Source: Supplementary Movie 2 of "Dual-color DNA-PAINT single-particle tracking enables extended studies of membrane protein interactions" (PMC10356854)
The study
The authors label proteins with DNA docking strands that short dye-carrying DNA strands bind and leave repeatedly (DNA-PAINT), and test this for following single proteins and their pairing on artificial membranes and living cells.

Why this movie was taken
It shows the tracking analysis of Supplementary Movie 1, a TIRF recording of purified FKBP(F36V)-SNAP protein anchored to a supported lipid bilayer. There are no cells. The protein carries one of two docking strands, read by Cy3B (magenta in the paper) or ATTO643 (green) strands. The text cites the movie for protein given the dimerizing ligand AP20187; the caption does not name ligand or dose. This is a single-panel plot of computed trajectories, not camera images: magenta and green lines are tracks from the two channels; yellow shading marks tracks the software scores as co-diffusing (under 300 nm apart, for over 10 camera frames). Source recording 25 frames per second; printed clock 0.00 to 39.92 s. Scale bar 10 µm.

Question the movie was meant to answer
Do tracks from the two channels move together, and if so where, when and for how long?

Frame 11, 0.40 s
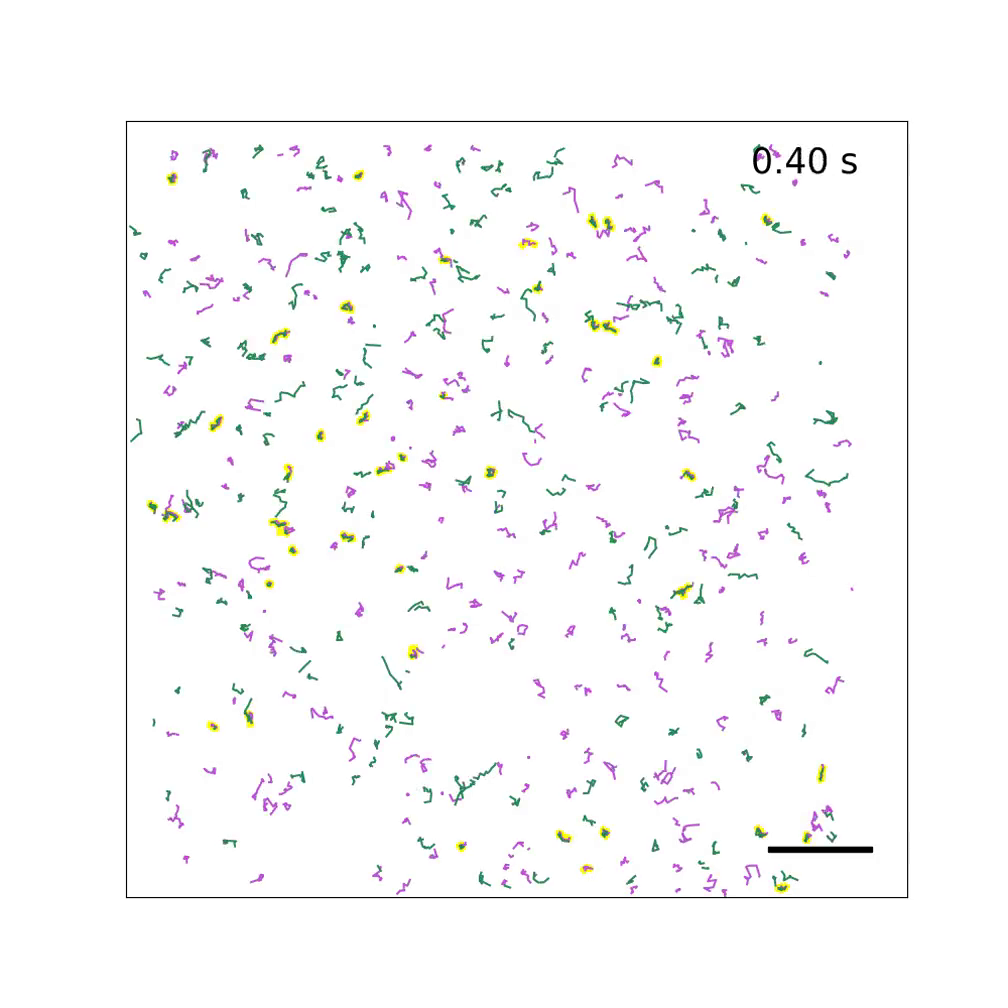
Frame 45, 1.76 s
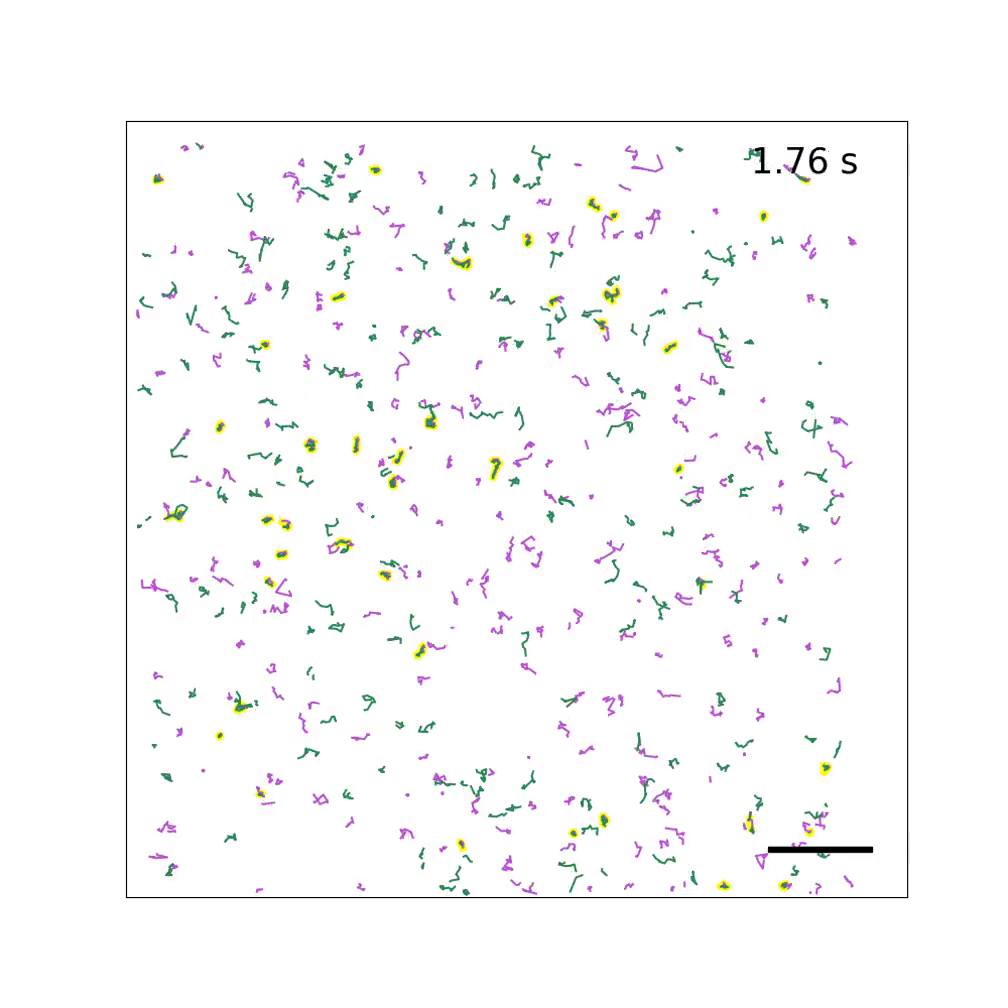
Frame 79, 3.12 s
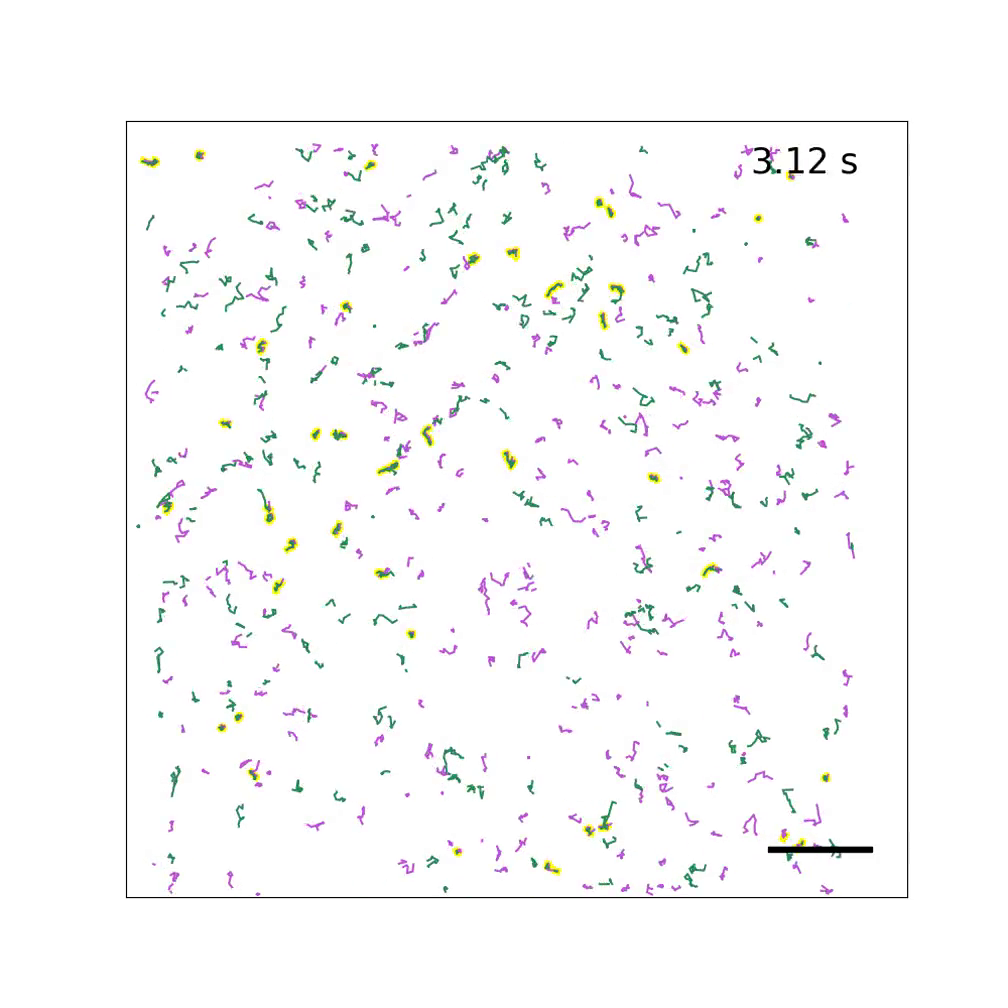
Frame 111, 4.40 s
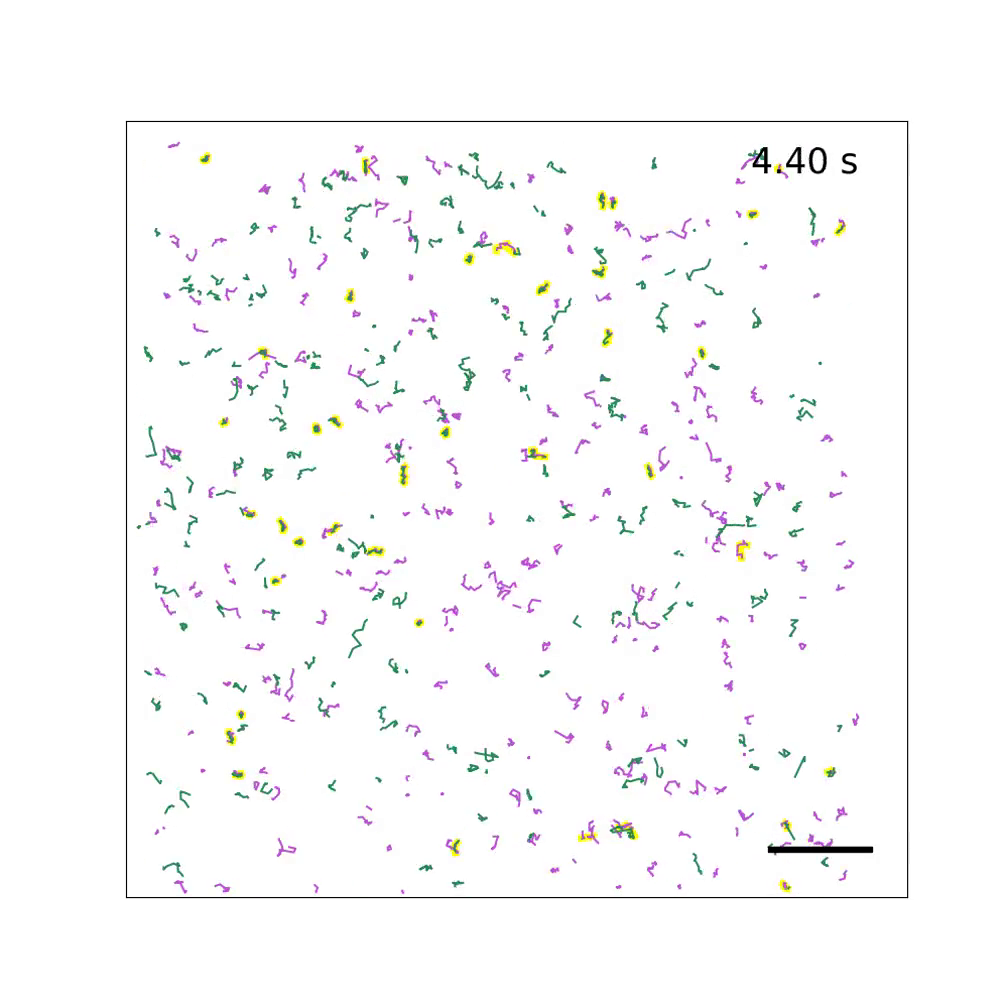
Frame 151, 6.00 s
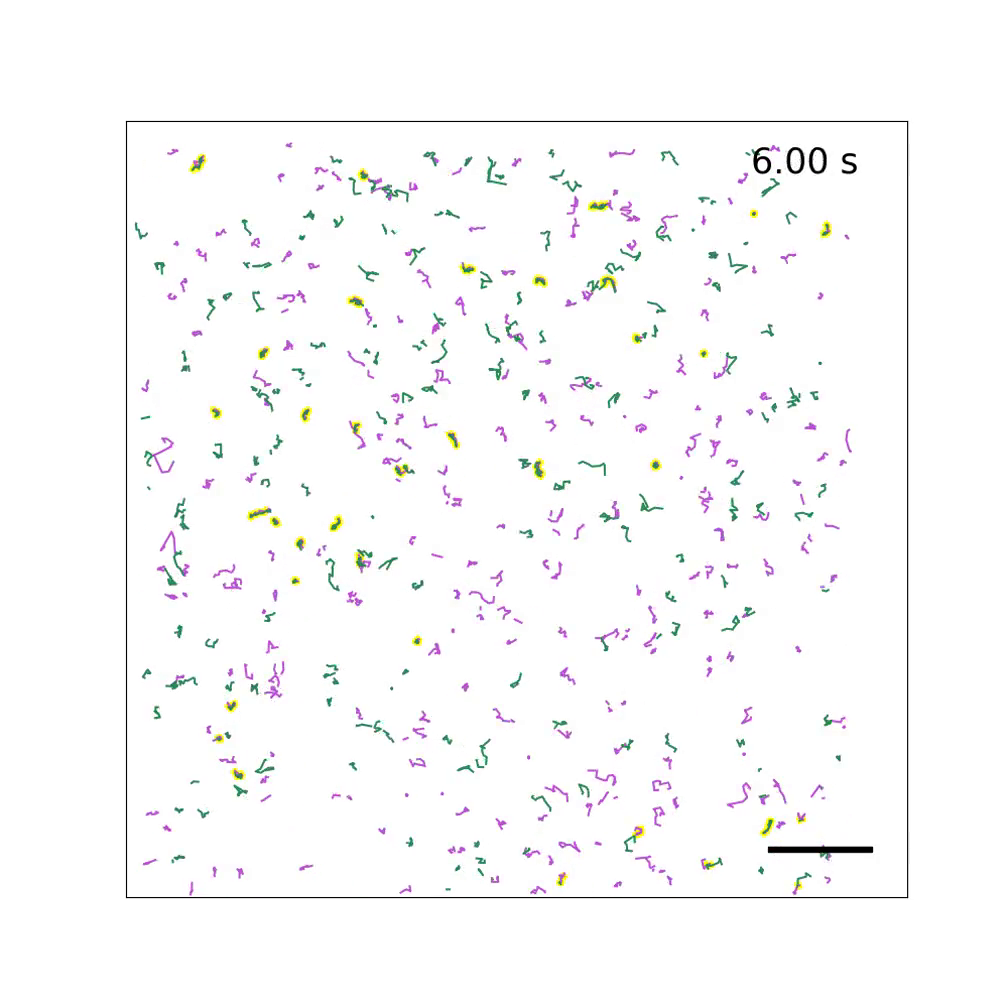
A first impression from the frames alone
One pair seems to stay marked for almost all 40 s while diffusing far more slowly than the others, yet it is not pinned. Seen: a marked pair appears at nearly the same place in almost every contact-sheet frame. It drifts slowly left over the first 3 s. From about 3 s to the end it stays within roughly 3–4 µm, usually shifting only a few tenths of a µm between sheets about 1 s apart. Freely diffusing pairs at the notes' 0.3 µm²/s would have an r.m.s. displacement near 7 µm over 40 s. It keeps wandering, so it differs from the pairs that freeze within 0.1 µm. Inference: the long marking and low mobility fit a small multi-protein cluster. Several docking sites of each kind would hide dye exchange, and several anchors would add drag. A dimer in a viscous patch, or a partly inserted or doubly anchored protein, could look similar. The ligand alone should stop at dimers, so a cluster would need SNAP or lipid-anchor aggregation.

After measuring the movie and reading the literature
One slow, long-lived protein pair, probably ordinary
One two-colour protein pair on the artificial membrane is marked for almost the whole 40 seconds and for the last 27 seconds moves about three times more slowly than the typical pair, but it started at ordinary speed, two other pairs were also slow, and nothing measured shows that it is a cluster.

The decisive test, the brightness of this pair, could not be done. Movie 1 is captioned as the camera view of these tracks, yet it did not register with Movie 2 in any orientation or time shift tried, whereas the same method recovered a known match strongly (z 103 against about 8). What follows is therefore about motion only.

The first reader noticed a two-colour pair right of centre that stays marked for nearly the whole movie while moving little. Tracking confirms this for that one pair: a marked object can be followed from frame 5 to 999, marked in 99% of kept frames. The linker broke at three places, but frame sheets show a single object through each. A magenta trail touches or lies beside it there, so I infer rather than show that its Cy3B partner stays the same.

The pair is not uniformly slow. In its first 4 s it moved at an apparent 0.35-0.38 µm²/s, an ordinary value; over its last 27 s it moved at about 0.08. The median of 44 marked segments is 0.25. A value this low is not surprising somewhere among 44 segments of mixed length, but none of 400 simulated 27-s segments at 0.25 went below 0.107. The pair was picked for being slow, and the change in speed was tested in this pair only, with a window chosen afterwards. It is not unique: three pairs make up four slow segments among the 16 longest.

Does this mean a small cluster? Long marking is no evidence: the paper reports a mean co-diffusion time of 24 s and follows dimers for minutes, and two pairs of ordinary speed last over 34 s here. A permanent cluster should have been slow from the start. A viscous patch is not supported, as single proteins within 3 µm move normally, though that test had no positive control. Most likely is a dimer with variable grip on the membrane or glass; its two His10 tags could hold different numbers of nickel lipids (materials). That cause is untested. A change of composition when a magenta track meets the pair at 12-13 s is possible but undemonstrated.

Movie 1 contained no comparable pair among 66 short tracks, a weak test. The paper's Supplementary Figure 5 already plots dimers staying within a few µm for over 200 s. The nearest opened study outside the paper, DNA origami on bilayers, found uniform Brownian motion. The observation is real, a further example of a known kind; the cluster reading is not supported.

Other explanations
1. Permanent multi-protein cluster (first reader), about 10%. For: low late D; additive drag is established knowledge. Against: ordinary speed for the first 4 s (n = 1); a bivalent ligand. The decisive brightness test could not be run, so it is not excluded.

2. Assembly change during the recording (third labelled protein joining, or Cy3B partner exchange, at about 12-13 s), about 8%. For: a magenta trail meets the object at f301-325 and D is lower afterwards. Against: a magenta trail is seen separate again by f327; earlier contacts (f35-43, f103-111) were not followed by comparably low, lasting D; tracker reassignment would look the same.

3. Local viscous patch, about 10%. Against: unmarked tracks within 3 µm have normal trail extents (median 1.29 µm, n = 61, against 1.29 µm beyond 15 µm, n = 15,016). This test had no positive control and would miss a smaller patch.

4. Different pairs in succession, about 5%. Against: continuity through the breaks.

5. Chance at one common D plus picking a slow pair, about 7%. For: the minimum among 44 segments is within simulation. Against: the 27-s segment and the wide CV are not.

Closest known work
Nearest opened: PMC10356854 (source): same assay; Supp. Fig. 5 shows comparable compact, minutes-long dimers. What is left as new is only a per-pair measurement: one pair whose speed falls about four-fold within 40 s, cause unknown.
PMC8295357 (opened at passages): DNA-PAINT tracking of DNA origami on supported bilayers; 10-s pieces of long tracks gave a D scatter agreeing with uniform Brownian motion. Same label idea and bilayer; differs in cargo (eight biotin anchors) and finds no excess mobility change.
PMC6023006 (opened at passages): review of diffusion in model membranes; its reference list cites Ziemba & Falke 2013 on additive drags of bound lipids and inserted domains (title only; not opened).
PMC11957375 (abstract only): single-lipid mobility in colloid-supported bilayers varies over three orders of magnitude.
PMC8490153 (abstract only): mass photometry on supported bilayers, which could count subunits.

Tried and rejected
Centroid linking was replaced by overlap linking; the two split pairs differently, e.g. a marked track of 36 s in a check (f3-903) appears as f3-507 in a check, so durations depend on the linker. Registration of Movie 2 to Movie 1 by circles, magenta spots and trails with time shifts all failed while the positive control worked; so no brightness was measured for this pair. In Movie 1, green brightness rose weakly with D (rho 0.31, p 0.013) and magenta did not change (rho 0.11, p 0.38): no sign that slower pairs are brighter, but these are other molecules with circle overlay and display clipping. Movie 1 pairs were faster (median D(2 s) 0.436 against 0.246), through a different detection method, so the two are not directly comparable. Viscous patch tested and not seen. An 869-frame segment (f3-871) equals the duration of Fig. 1e, but shape and position did not fit. Movie 3 tracking caught the clock text and was discarded. D comes from centroids of roughly 10-frame trails; simulated D 0.25 returned a median of 0.226 at 2 s.

